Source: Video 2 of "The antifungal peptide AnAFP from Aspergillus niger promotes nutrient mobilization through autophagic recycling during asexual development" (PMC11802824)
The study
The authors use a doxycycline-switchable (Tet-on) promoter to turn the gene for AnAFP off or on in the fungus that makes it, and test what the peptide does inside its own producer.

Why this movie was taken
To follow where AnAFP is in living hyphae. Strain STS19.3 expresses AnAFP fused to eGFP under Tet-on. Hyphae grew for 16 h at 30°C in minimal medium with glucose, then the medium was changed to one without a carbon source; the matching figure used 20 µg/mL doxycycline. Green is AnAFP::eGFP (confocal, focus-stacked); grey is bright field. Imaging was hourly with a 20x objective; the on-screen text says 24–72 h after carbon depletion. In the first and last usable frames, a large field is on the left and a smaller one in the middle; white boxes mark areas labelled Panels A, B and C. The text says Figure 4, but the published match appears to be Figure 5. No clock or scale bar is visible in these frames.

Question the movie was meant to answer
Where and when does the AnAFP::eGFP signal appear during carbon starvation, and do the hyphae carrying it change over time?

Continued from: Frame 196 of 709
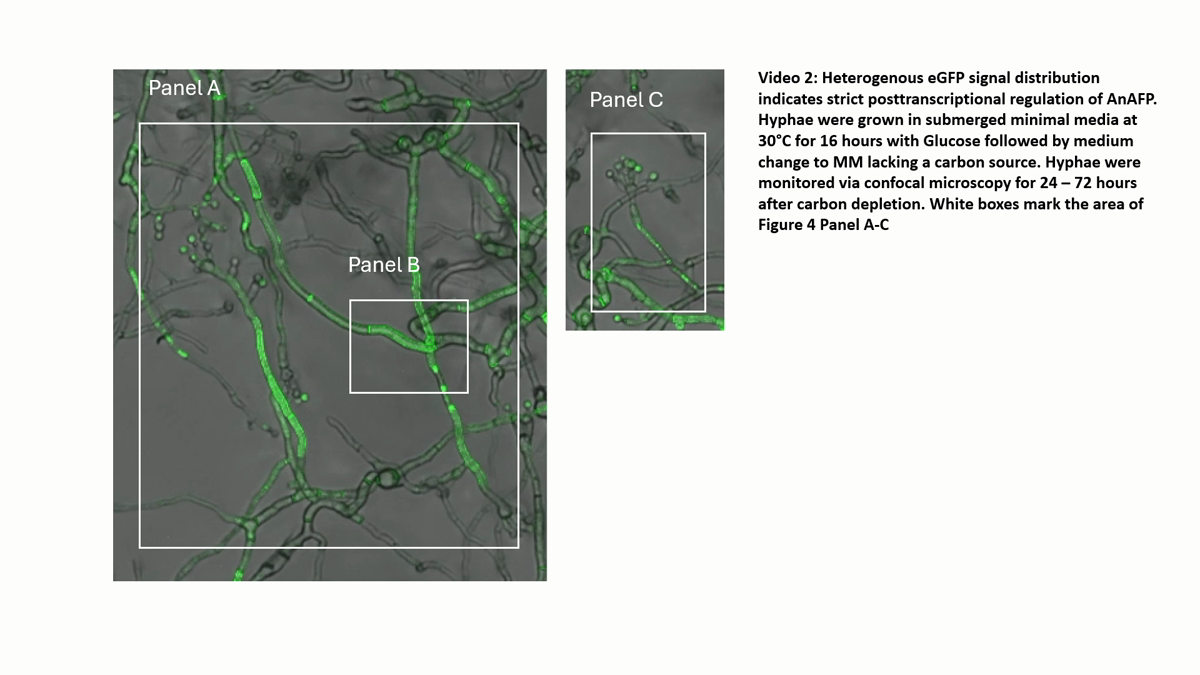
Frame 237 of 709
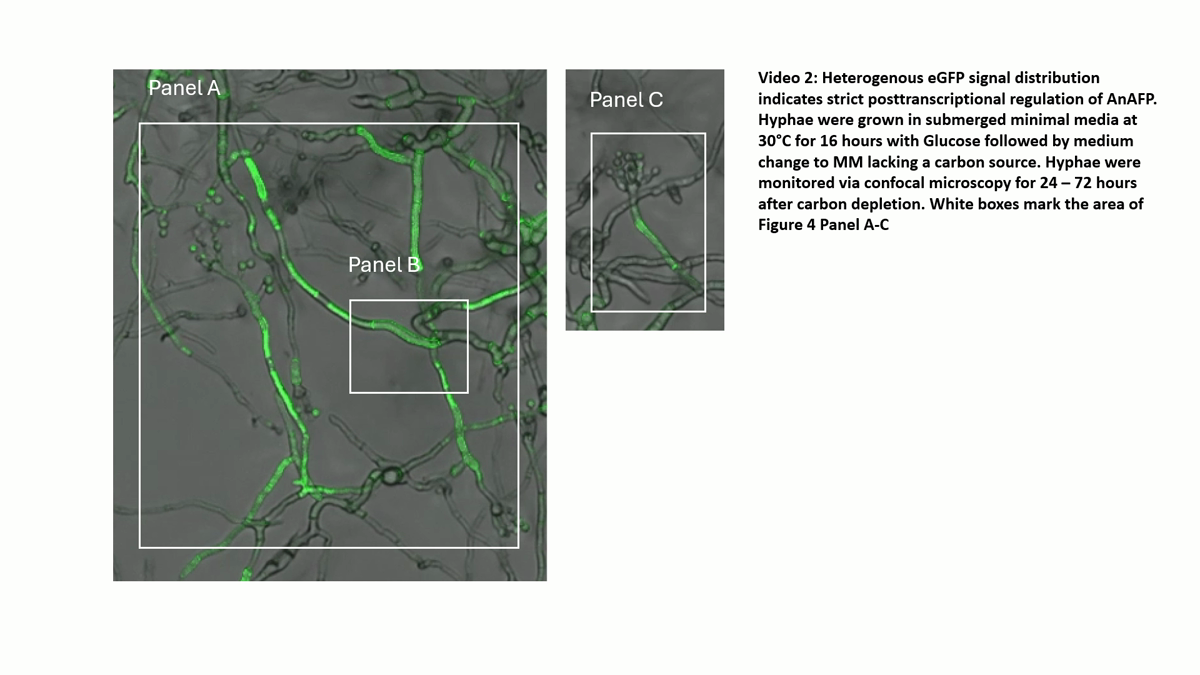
The replayed images now resolve the order in which compartments condense, empty and refill. The long hypha entering Panel B goes first: its even AnAFP::eGFP breaks into bright plugs separated by gaps. The reproductive hypha in Panel A turns into grains in the following image. Both then settle into narrower threads, while the compartment inside Panel B stays broad.

As the reproductive hypha condenses, label crosses its sharp lower border and its base and parent branch brighten. That weakens my closed-septum reading: any barrier was temporary or leaky, and cytoplasm may have moved out, although new synthesis in the branches would look similar. The vertical hypha's stretch through Panel B beads and darkens, and late in the interval the hypha to the right of the box condenses into a bright thread.

In Panel C, label gathers in the neck just beneath the head, above the septum that once bounded the bright stalk; the stalk itself stays a faint strand. The neck beneath the original head in Panel A fills at about the same time, so surviving compartments under both heads probably keep making the fusion or take up cytoplasm from neighbours. The bright stalk and dark hyphae in the last Panel C image mark the restart of that field, not regrowth down the stalk.

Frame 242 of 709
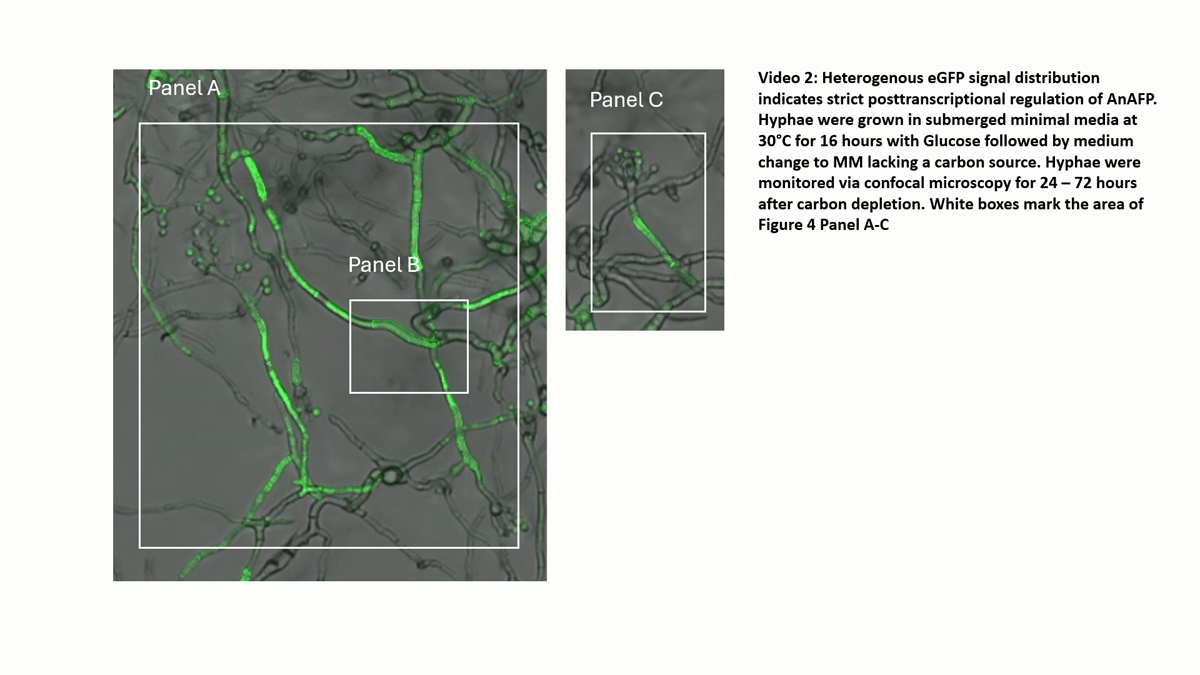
Most of the mycelium holds steady over this single step between replayed images. In Panel A, the branch toward the swollen cell carries slightly more continuous AnAFP::eGFP, compatible with transfer from the condensed reproductive hypha or with local synthesis. The neck beneath the original head keeps the label it gained late, although the hypha behind it is almost empty.

The Panel B compartment stays broad beside neighbours that have already condensed, so a high fusion-protein level alone does not set when a compartment fails. Its label looks slightly denser along the margins than in the middle, as expected if vacuoles occupy the centre, but these are not resolved.

Panel C has restarted and shows its opening images. Its stalk and a few head cells brighten as they did at the start of the first pass, above and below a pale neck, so this is early accumulation and says nothing about recovery after loss.

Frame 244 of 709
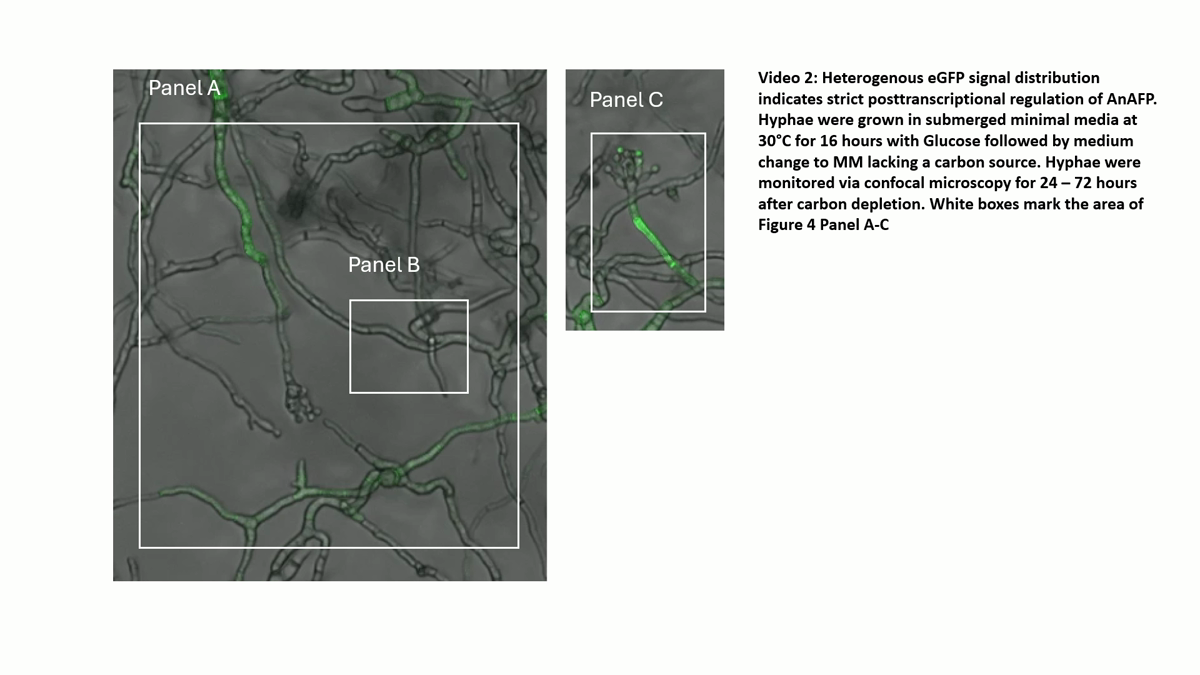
The last full compartment in Panel B collapses, then the recording restarts for the large field. Between two images, the compartment's broad AnAFP::eGFP becomes a narrower, brighter, grainy strand with little change in total signal, while the labelled part of the vertical hypha above and the hypha leaving below hardly change. Because the adjoining stretch of the same hypha had already condensed, this compartment probably kept its turgor longer and then lost water and volume quickly. It is the same collapse seen on the first pass, so it confirms the order but is not a second example.

The large field then returns to its starting state, with a short unlabelled stub below Panel B and the compact head back in Panel A. Panel C restarted two images earlier and is already in its opening images, with a full labelled stalk below a pale neck. The two fields therefore play with a constant offset, and events that coincide on screen are not simultaneous in the culture.

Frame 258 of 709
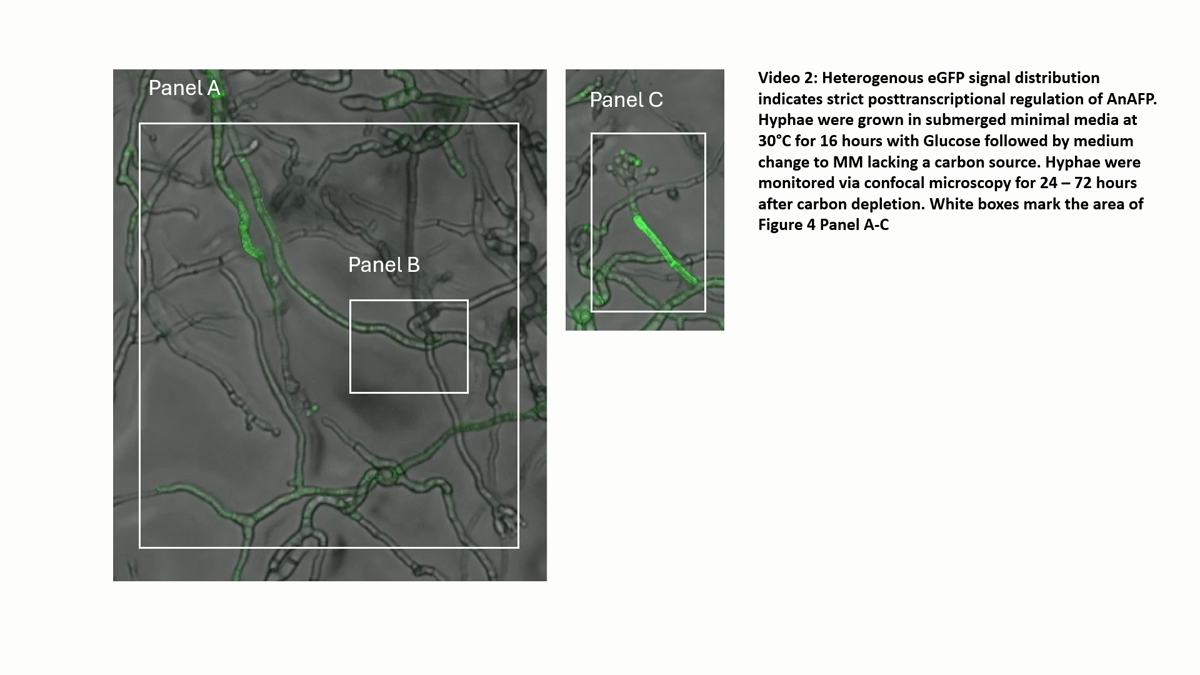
The replayed early images separate growth from AnAFP::eGFP accumulation. The two thin reproductive hyphae, one leaving Panel B and one rising from a branch near the swollen cell, make most of their length first and stay almost unlabelled. The established long hypha entering Panel B does not visibly extend, yet gains label steadily and evenly. Growing hyphae may stay dim because new volume dilutes the fusion and because tips are the main sites of secretion in filamentous fungi (PMC8303533), although low synthesis would look the same. A gradual rise fits continued synthesis or slower turnover better than a sudden opening of one septum.

In Panel C, still two images ahead, the stalk brightens up to its sharp border while the neck above stays much paler, repeating the first pass. Its base compartment, separated by a bright crossband, catches up in one step as hyphae beneath the head also gain label.

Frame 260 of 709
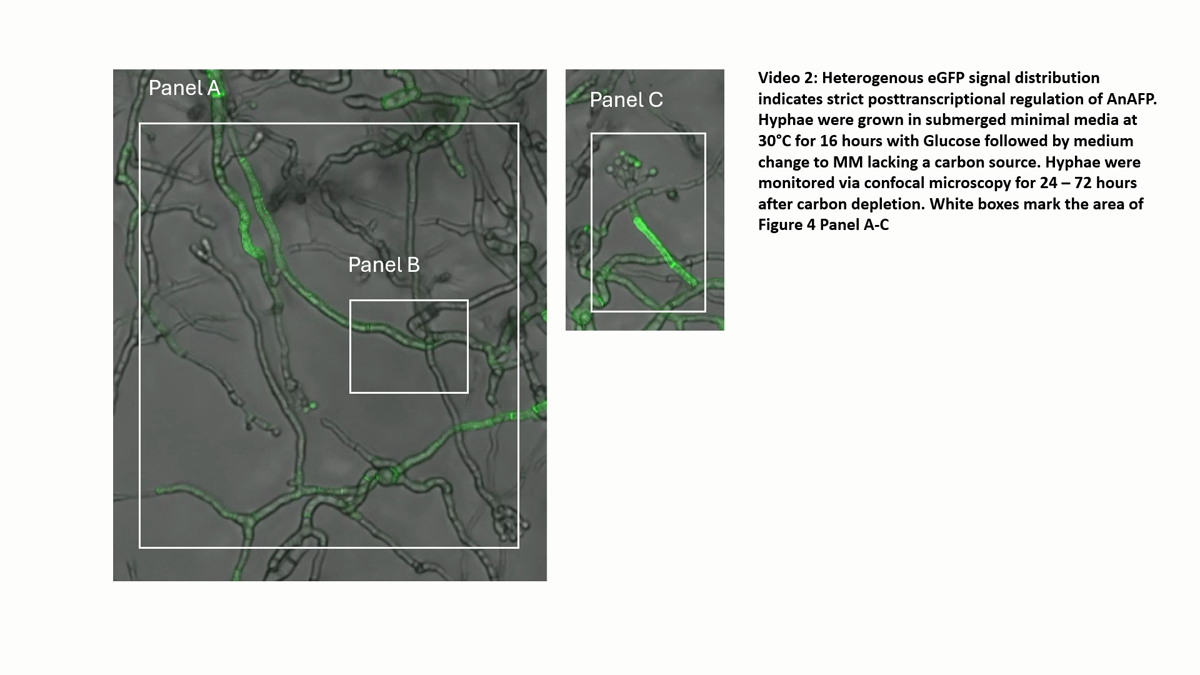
The reproductive hypha in Panel A changes from lengthening to forming short finger-like cells at its tip, probably the spore-bearing cells of a reduced conidiophore, while still almost free of AnAFP::eGFP. On this replay, differentiation therefore starts before the strong label arrives, so abundant fusion protein is not needed to begin it.

The long hypha entering Panel B gains signal in the same interval and brightens below a sharper upper border, while the thin hypha crossing it stays dim. The branch running from the swollen cell toward the field edge also looks brighter, but much of this is recovery from a dip in the preceding image, when the whole large field was slightly dimmer. Its label is stronger far from the swollen cell, with intense crossbands near the edge that are probably septa. That gradient argues against the swollen cell as the source; local synthesis or inflow from beyond the field fits better.

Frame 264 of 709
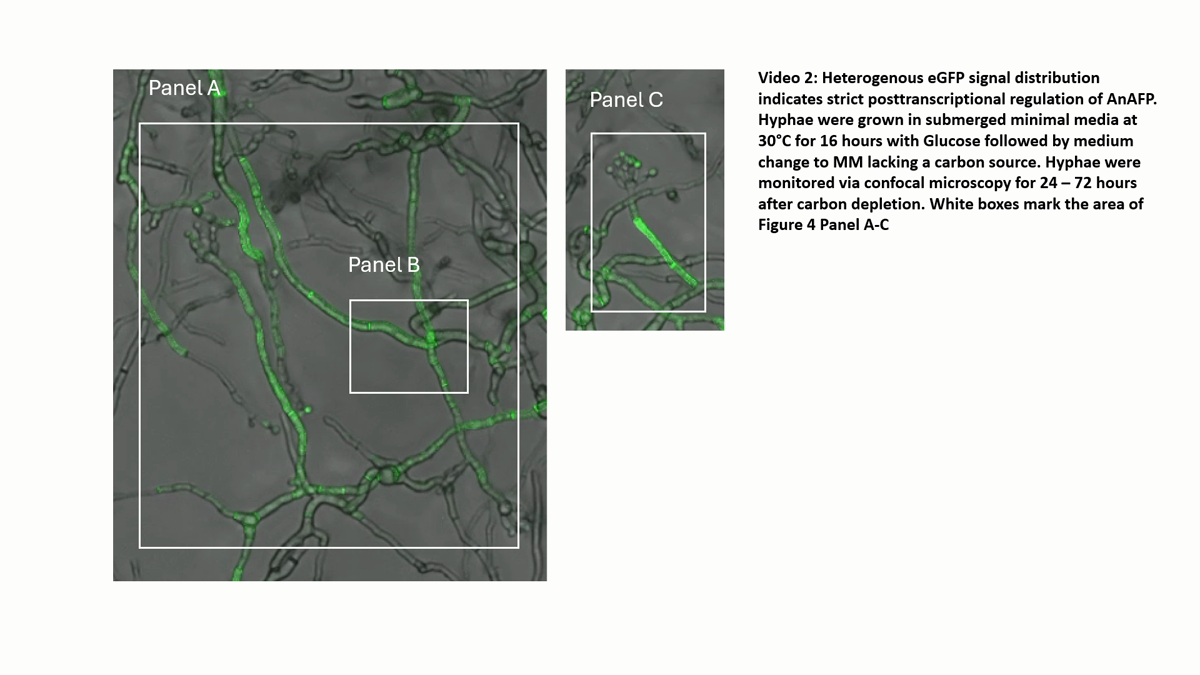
The two thin hyphae that had stayed dim now fill with AnAFP::eGFP between two successive images, just as the Panel A hypha's finger-like tip becomes a cluster of rounded cells. Its tip hardly advances, so the end of growth could let the fusion accumulate as dilution and tip secretion fall. The rise looks too steep for that alone, so faster translation or late promoter activity may add to it.

Both hyphae gain label over long stretches at once, although they arise from different parts of the mycelium, and the Panel A hypha again becomes brighter than its parent branch. The matching image of Panel C, already shown, makes a similar step: in each field total label rises by about a third. The swollen cell and the branch to the field edge hardly change, so the step is not a uniform brightness shift. This favours local accumulation under a shared developmental or starvation cue over inflow from one source. A longer pause between these two images could make the rise look steeper than it was.

The Panel A head cells stay paler than the stalk, so the label is not simply being delivered to forming spores. The sinuous hypha stays brightest at its bend, with weaker label above it.

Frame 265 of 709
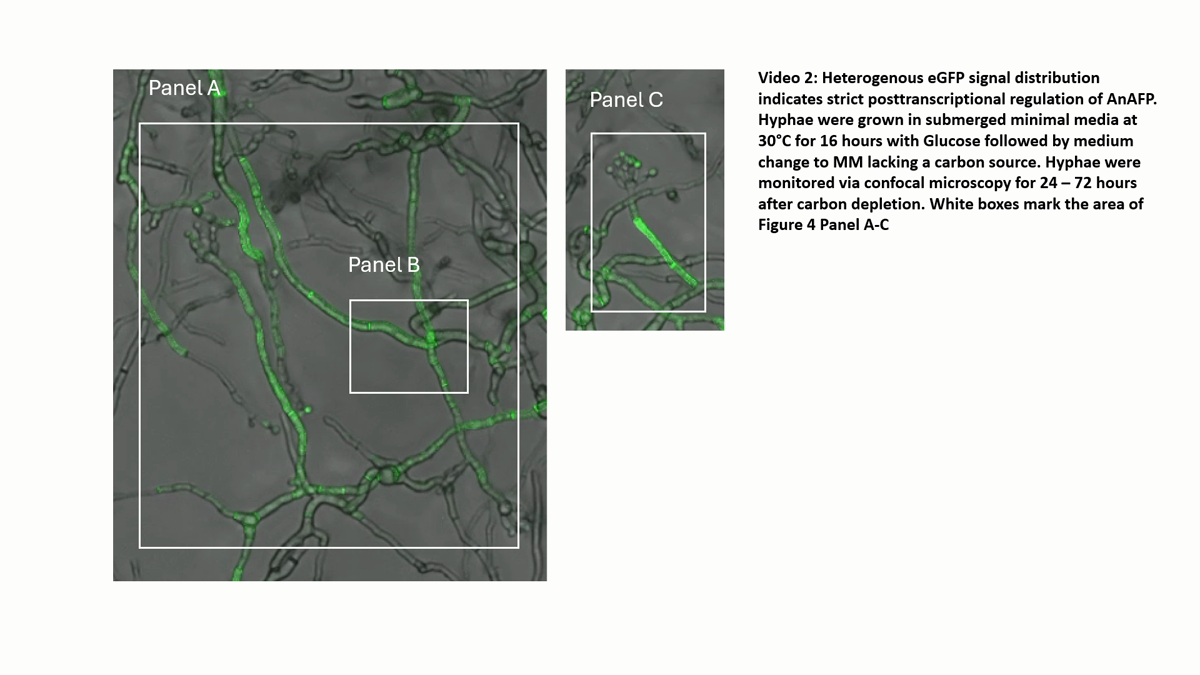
The mycelium shows no visible change here. Each recorded image is held for about four movie frames, with about 28 images per pass, and these neighbouring frames hold the same one. The match therefore says nothing about how stable AnAFP::eGFP is in these compartments.

The held image does show how finely the label is partitioned. The sinuous hypha is bright near the field edge, weaker along the next stretch and intense again at its bend. At the left of Panel A, another labelled hypha ends abruptly against a pale continuation, and the newly filled reproductive hypha stays brighter than its head cells. Such steps fit septa limiting exchange between compartments that differ in synthesis or turnover. In related colonies, Woronin bodies that plug septal pores are known to keep neighbouring hyphae different (PMC6972715). No septal plug is resolved here, and the pattern alone cannot separate translational control from uneven promoter activity.

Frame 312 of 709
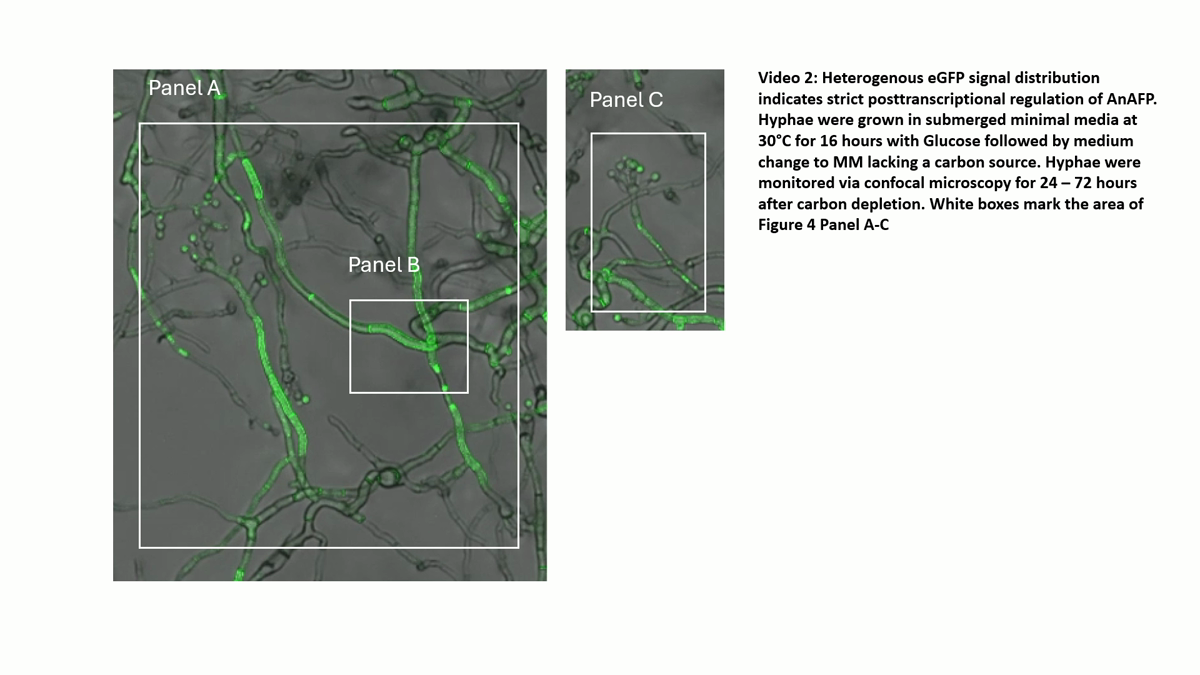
Starving compartments pass through the same sequence again, and this replay shows that the Panel C stalk condenses before it darkens. Its upper part thins while the compartment at its base turns intensely bright; the whole stalk then becomes a bright thread and is almost gone shortly afterwards. On screen this begins before the sinuous Panel A hypha narrows, but Panel C runs two images ahead, so in matched images the sinuous hypha condenses first and the stalk follows within one or two images.

Narrowing with brightening fits water loss and shrinking cytoplasm, which concentrates AnAFP::eGFP before lysis, proteolysis or quenching removes its signal. After the loss, the stalk keeps only a faint row of spots and does not refill in this interval, which fits loss of its living contents. The hypha below Panel B meanwhile begins to bead.

Growth continues as well: a thin hypha extends past the reproductive hypha's base and carries weak label by the end. Its overlap could explain part of the label I described as crossing that border, weakening the case for transfer.

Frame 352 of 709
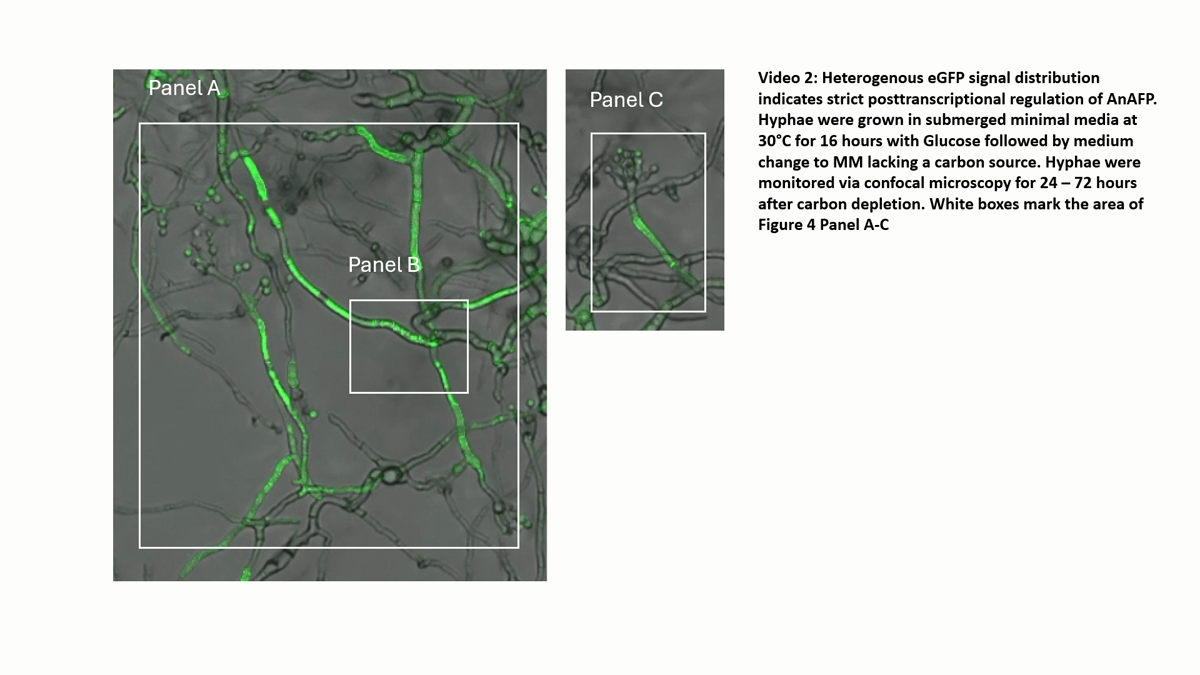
Late in starvation the mycelium empties compartments while nearby ones still gain AnAFP::eGFP. A side branch from the junction above Panel B, nearly dark at first, fills progressively over the last eight or nine images. Meanwhile the vertical hypha from that junction breaks into beads and then goes dark only in its stretch through Panel B, leaving a sharp border, and becomes brighter above it. The branch could receive recycled cytoplasm through open septal pores, but its sustained filling fits continued local synthesis equally well.

The gap in the hypha below the box fills with a thin strand soon after the vertical hypha's lower stretch has emptied, and about three images before the boxed compartment collapses. That order fits contents moving down as the emptying stretch fails, though they could also spread from the labelled pieces beside the gap; the later collapse cannot have filled it. The long hypha again breaks into plugs and gaps well before its boxed compartment condenses in the last image.

In Panel C, the neck beneath the head fills and bulges while the stalk stays faint, before that field restarts and shows its first images again.

